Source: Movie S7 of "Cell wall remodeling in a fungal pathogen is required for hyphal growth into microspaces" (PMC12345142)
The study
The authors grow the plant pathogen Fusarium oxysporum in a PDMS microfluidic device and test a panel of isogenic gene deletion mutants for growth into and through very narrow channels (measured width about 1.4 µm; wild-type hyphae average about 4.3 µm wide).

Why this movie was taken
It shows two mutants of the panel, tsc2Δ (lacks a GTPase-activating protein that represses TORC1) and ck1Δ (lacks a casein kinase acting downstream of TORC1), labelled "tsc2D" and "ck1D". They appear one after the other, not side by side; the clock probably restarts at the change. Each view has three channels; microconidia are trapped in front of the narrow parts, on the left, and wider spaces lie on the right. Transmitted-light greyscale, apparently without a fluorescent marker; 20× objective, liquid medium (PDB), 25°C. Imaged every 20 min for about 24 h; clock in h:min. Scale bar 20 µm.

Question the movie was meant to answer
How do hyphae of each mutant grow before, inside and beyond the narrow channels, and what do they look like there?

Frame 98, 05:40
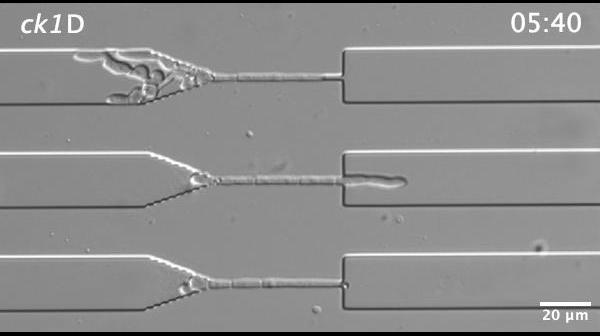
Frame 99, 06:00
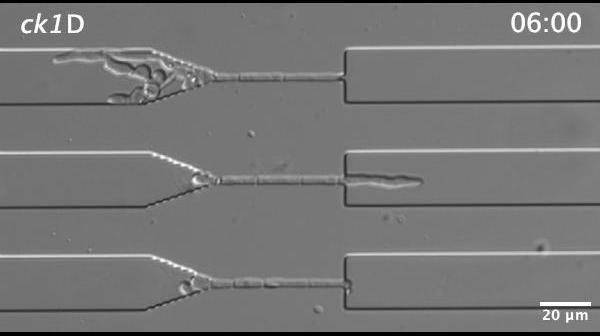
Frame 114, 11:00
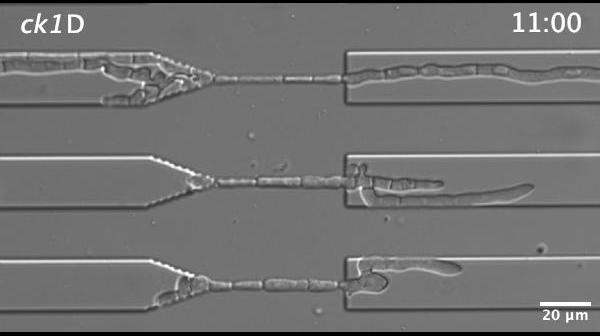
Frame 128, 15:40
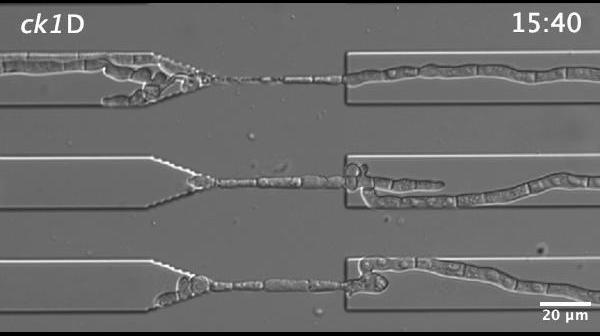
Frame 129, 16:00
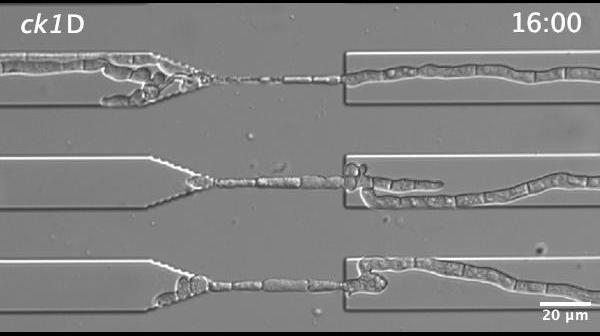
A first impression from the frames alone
Two of three ck1Δ apices fail after leaving the channel, one swelling into a bulb, and never restart. Seen: the middle tip slows and stops about 39 µm out by 07:40. The lower tip stops about 16 µm out and swells to roughly 8 µm by 08:40. Neither restarts by 23:00, while the upper tip runs on without stalling. Branches bulge behind the middle tip before its arrest is complete. Established: some fungi swell and rebranch after being squeezed, while Fusarium oxysporum usually passes unimpaired. Inference: without Ck1 the apex may lose focused wall delivery, or a new branch may drain supply from the old tip. The delay after exit suggests a failure to stabilise the rebuilt apex rather than a failure to pass.

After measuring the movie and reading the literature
Mutant fungus tips stall after a tight squeeze
In the one available clip of a Fusarium mutant lacking casein kinase 1, two of three hyphae stop at the tip soon after leaving a narrow channel, one of them ballooning, and carry on from side branches; whether the squeeze or the missing kinase causes this was not tested.

What cannot be said comes first: there is one ck1Δ clip with three hyphae, no wide-channel or complemented control, and no polarity marker. Cause and mechanism are untested.

After squeezing through a channel narrower than itself, a hypha must rebuild a normal apex. The upper ck1Δ hypha does, running on at about 0.39 µm/min. The middle tip slows from 0.26 to 0.06 µm/min and stops about 39-40 µm out by 07:40. The lower stops about 16-18 µm out by 07:20 and widens into a bulb of about 8 µm. Neither of these two tips of three moves again. The reader's description is right, with one addition: both hyphae resume through branches. Swelling began before the refocus at frame 107.

A branch stealing supply did not start the lower arrest: that tip had been still for over an hour and a half before its branch at 09:00. The middle tip had lost over half its speed, behind a fresh septum, when its first bump showed. Loss of focused wall delivery is plausible but unseen. The lower hypha also widens inside the channel in the same hours, hinting at a yielding wall along the hypha; that is inference.

Controls weaken specificity. One of three wild-type leading tips nearly stops for about five hours at 70-76 µm, and one of two fmk1Δ tips pauses twice, the second time for about six hours; both restart. A wild-type secondary branch stays stopped to the end. Permanent arrest is 2 of 3 in ck1Δ against 0 of 5 leading control tips, Fisher p about 0.11: not significant. In mpk1Δ and chs5Δ some leading tips swell or stay stuck just past the exit; three tsc2Δ tips and one gas1Δ tip do not.

Fig 1A of the source prints what appear to be the upper and middle hyphae but marks only the septa; the text describes post-exit arrest or swelling for mpk1Δ and, for ck1Δ, only abnormalities within the channel. Its pass rate requires normal growth after exit, so such failures are counted but not separated. Fig 2H shows no raised branching in ck1Δ.

The nearest precedent opened is F. graminearum Fgyck1: about 70% swollen tips on plain agar, some sprouting new hyphae, with F-actin absent from the Spitzenkörper core. N. crassa swells and rebranches after exit in such a device. What remains new is a small timed example in F. oxysporum. I read it as an expected wall and polarity defect, perhaps unrelated to the squeeze. Stall and restart counts in wide and narrow channels would decide.

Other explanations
1. New branch drains the old tip. Against: the lower tip stops by 07:20, its branch appears at 09:00; in the middle hypha speed had more than halved by 06:40 when the first bump is just visible, and a septum already lay behind the tip at 06:20. In the middle hypha (1 of 2) timing at 20 min steps cannot exclude an early contribution. 0.07 as initiating cause.
2. Squeeze-specific apical failure in ck1Δ, as in N. crassa. For: bulb within 18 µm of the exit. Against: 1 of 3 hyphae unaffected; the middle tip ran over 30 µm before slowing; no wide-channel test. 0.18.
3. Stochastic stalling not due to Ck1. For: a wt leading tip creeps only from about 70 to 76 µm between about 13:00 and 18:00; an fmk1Δ tip pauses near 41 µm (about 12:00-14:00) and again at 55 µm (about 16:00-22:00), the latter against a side wall; a wt secondary branch stays stopped from about 12:00 to 22:40 (last by eye). Against: both control leading tips restart and do not swell. 0.18, mostly for the middle hypha.
4. Obstacle, focus or medium exhaustion. Against: no object seen, sister branches extend in the same space, swelling precedes the refocus. 0.02.

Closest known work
NEAREST: PMC9408904 (opened, passages): F. graminearum Fgyck1, about 70% swollen tips, new hyphae from some, F-actin missing at the Spitzenkörper core, reduced Mgv1 phosphorylation. Same: CK1-family loss, swollen tip, regrowth. Differs: species, agar, no constriction, no time course. Left as new: only the timed arrest of 2 of 3 F. oxysporum ck1Δ tips after a channel, with the stop preceding the branch in one and slowing preceding it in the other.
PMC8092280 (opened, passages): same device type; N. crassa tips swell, stop or rebranch after exit with loss of CHS-1 focus; almost all F. oxysporum pass. Differs: wild types, fast-growth mechanism.
PMC12345142 (source, opened): arrest, swelling or branching after exit in sister CWI mutants.
PMC9786551 (opened, passages): F. oxysporum ck1Δ, high Pma1 activity, reduced growth, altered Mpk1; my search words returned no tip-swelling passage.
PMC11482207 and PMC5519613 (abstracts only): Candida apices stop and swell in macrophages; A. niger apical compartments can often grow alone.

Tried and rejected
Refocus as cause of the bulb: rejected, widening starts before frame 107. Branch as initiator: rejected in the lower hypha, unlikely in the middle. Obstacle: none visible. ck1Δ-only stalling: rejected. Bulb area after frame 108 discarded because the mask merges with the branch; in-channel widths of 9-13 µm discarded because they are implausible and debris lies beside the middle channel. Septum positions, the wt branch arrest and the mpk1Δ, chs5Δ events are by eye. Literature searches found no report of ck1Δ tip restart after confinement; they reach only open titles and abstracts.

